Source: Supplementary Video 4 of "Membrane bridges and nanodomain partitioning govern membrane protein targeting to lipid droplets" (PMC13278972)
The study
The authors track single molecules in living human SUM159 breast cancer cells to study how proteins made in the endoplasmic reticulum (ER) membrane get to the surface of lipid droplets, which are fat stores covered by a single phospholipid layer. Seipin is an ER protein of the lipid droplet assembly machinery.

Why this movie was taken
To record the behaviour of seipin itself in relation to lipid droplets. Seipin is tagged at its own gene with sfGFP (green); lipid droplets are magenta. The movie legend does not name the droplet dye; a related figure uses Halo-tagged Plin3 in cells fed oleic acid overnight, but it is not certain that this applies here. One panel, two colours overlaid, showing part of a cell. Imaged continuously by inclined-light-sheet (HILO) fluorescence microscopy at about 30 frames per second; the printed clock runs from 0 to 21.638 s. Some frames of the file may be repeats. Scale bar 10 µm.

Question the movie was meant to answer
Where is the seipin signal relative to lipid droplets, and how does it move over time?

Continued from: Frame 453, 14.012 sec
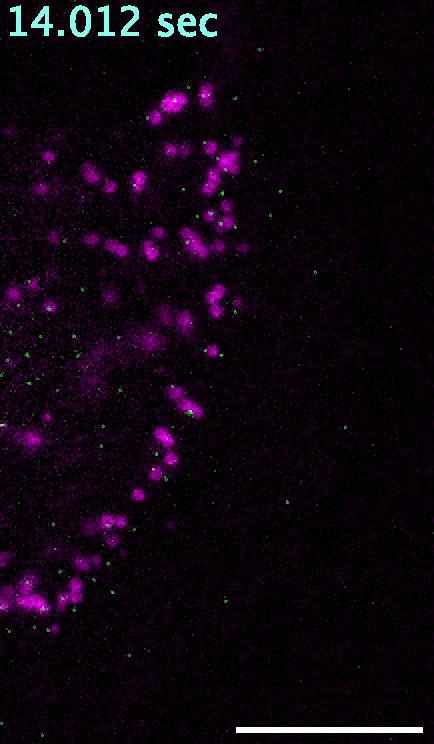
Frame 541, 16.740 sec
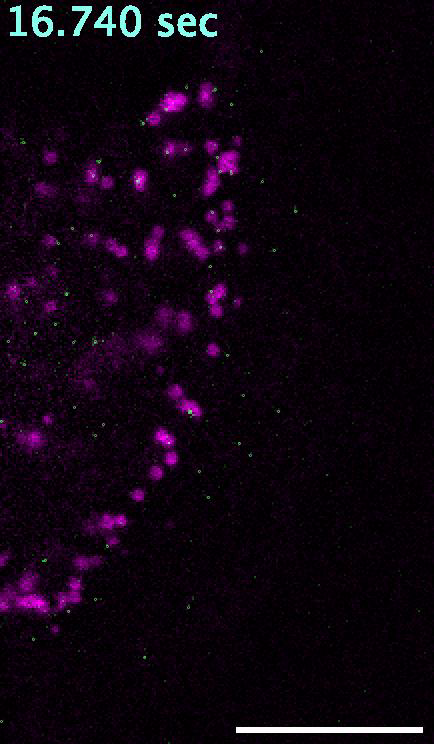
Seipin keeps its place on the chain's lower droplet, where signal is conspicuous at 14.880, 15.376 and 16.740 s and sparser in between. Averaged over seconds this site declines only slowly, so the sparse frames are flicker of a standing ER contact with few unbleached tags rather than departure and return. A focus about 2 µm outside the chain around 14.5 s is gone by 14.880 s, when the chain brightens, but frames this far apart cannot show that it was captured. The single droplet between chain and pair carries a compact focus at its edge by 15.376 s and little at 16.740 s, while the pair stays sparse.

In the interior, seipin appears by 15.872 s where no sharp droplet lies, is compact at 16.244 s and looser at 16.740 s, all within about 0.4 µm. It may be briefly confined in ER, or sit by an unfocused droplet.

One interior droplet group turns slightly while seipin recurs on it, too intermittently to show that they move together. Arc droplets barely move, and droplet signal overall is down to about a quarter of its start.

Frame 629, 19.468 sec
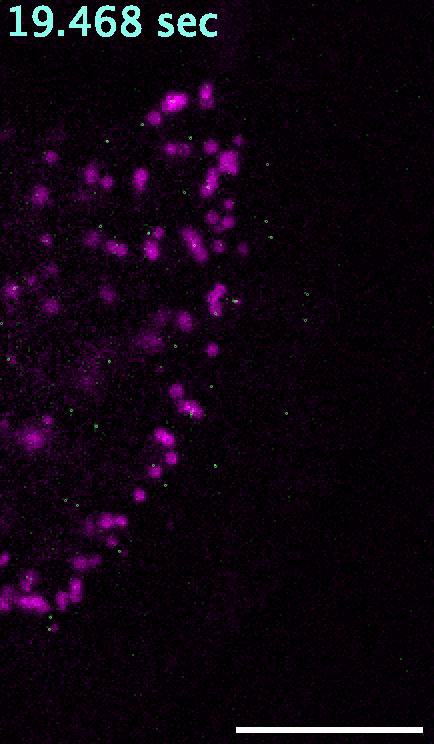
Seipin builds up again on the small, dim droplet beside the paired droplets, against the cell-wide decline. Signal is weak there at first, detectable at 18.104 s, then conspicuous at 18.600, 18.972 and 19.468 s at the same edge of the droplet, while the pair itself carries little. Bleaching cannot raise a signal, so complexes arrived at this contact, recovered from a dark state or came into focus; which of these cannot be traced. Return to the same edge points to a standing ER contact on this droplet.

Seipin also holds to one edge of the single droplet between chain and pair from 18.104 to 18.972 s, then fades, and on the chain's lower droplet it brightens at 18.972 s after a sparse spell. In contrast, the interior gathering seen at 16.740 s loosens and is gone by 18.104 s. Interior foci end sparser overall, probably mostly through bleaching. Arc droplets barely move.

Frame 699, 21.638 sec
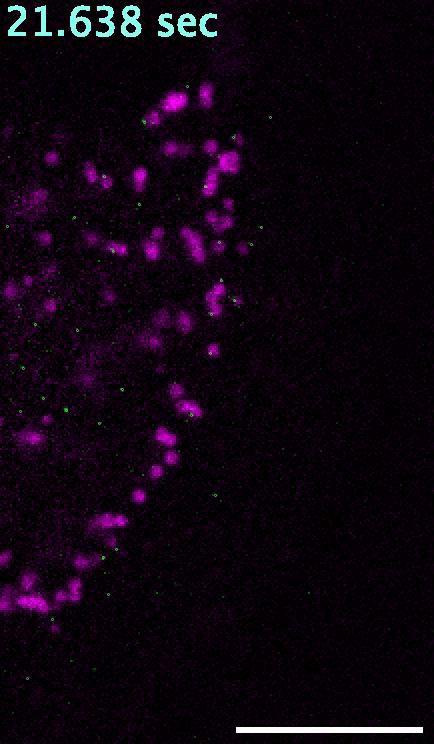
Seipin ends the movie much as it began, recurring at fixed places on droplet edges while other complexes linger in ER with no visible droplet. On the small dim droplet beside the pair, signal stays conspicuous through 20.212 s, weakens, then recurs at the same edge at 20.956 and 21.638 s, supporting a standing ER contact. On the chain's lower droplet seipin has now kept one position since the first frame, about 21 s. It also returns to the single droplet between chain and pair by 21.266 s.

In the sparse periphery, two foci roughly 4–5 µm from any visible droplet are present from 19.840 to 20.956 s and flicker afterwards. One stays within about 0.4 µm while the other drifts some 0.6 µm toward it, which fits slow or confined diffusion in ER. One interior droplet blurs while arc droplets stay sharp, so local defocus can hide seipin.

Overall, seipin favours fixed sites on droplets and shifts with the one arc droplet that visibly turned, whereas seipin in the ER wanders. Bleaching to about a sixth of the starting signal hides how long each complex stays, and no capture or release could be traced.

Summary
Seipin is an ER membrane protein that other work places at the neck joining ER to lipid droplets. Here it behaves in two ways. On droplets it forms compact foci that keep one place, usually at an edge. On the chain's lower droplet it holds a single position for the whole 21 s, and a small dim droplet beside the pair carries a focus from 0.000 to 21.638 s, with dips and a clear regain at 18.600–19.468 s. Between droplets, seipin wanders along short stretches of ER, gathering and loosening in one interior patch for about 10 s. The elongated droplet just below the chain turns by some 35° between about 4.5 and 5.9 s and swings back between about 9.4 and 10.7 s, and its seipin focus moves with it both ways. Other arc droplets stay nearly stationary. Seipin signal falls smoothly across the cell from the first second, to under half on droplets by 8.556 s and about a sixth at the end, although droplets stay visible. Bleaching probably drives most of this. Most fades lasting a fraction of a second are flicker at an occupied site.

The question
The movie answers the question of place well and that of movement in part. About three quarters of droplets carry a seipin focus in the first 4 s, far more than equally sized spots of ER away from droplets (about a fifth), and most are still occupied at the same point over the next 4 s. Seipin also forms foci in ER without a detectable droplet. Foci on droplets spread more slowly (apparent diffusion about 0.02 µm²/s) than those away from them (about 0.04 µm²/s, an underestimate because fast foci are lost). This fits confined seipin at ER–droplet contacts, and in fly cells seipin foci associated with droplets are likewise less mobile [PMC5035145]. The turning droplet shows seipin travelling with its droplet. Stillness for less than a second does not mark attachment, since some droplet-free foci are also held (between interior rows to 12.152 s). The movie does not give residence times of single complexes or show capture or release.

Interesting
First, seipin stays on one member of a droplet through a turn and its reversal (about 4.5–10.7 s). The contact, and the ER holding it, must shift with the droplet. Confidence is good for the co-movement in this one droplet, low for what pulls it; imaging ER and microtubules together with seipin would test it.

Second, seipin foci 4–5 µm from any visible droplet stay within a few tenths of a micrometre for up to about a second. They could be slow complexes, ER-confined ones, or seipin waiting at nascent droplets. Confidence is moderate for restricted movement, low for the cause. Brighter, photostable labelling with ER and LDAF1 markers, with and without oleic acid, would separate these.

Third, apart from the turning droplet, arc droplets barely move for 21 s, while an interior droplet shifts by about 0.4 µm with faint seipin still on it. The arc may be anchored by ER, cytoskeleton or the nuclear border. Confidence is good for the motion, low for anchoring; nuclear labelling, cytoskeletal drugs and acute seipin degradation would test it.

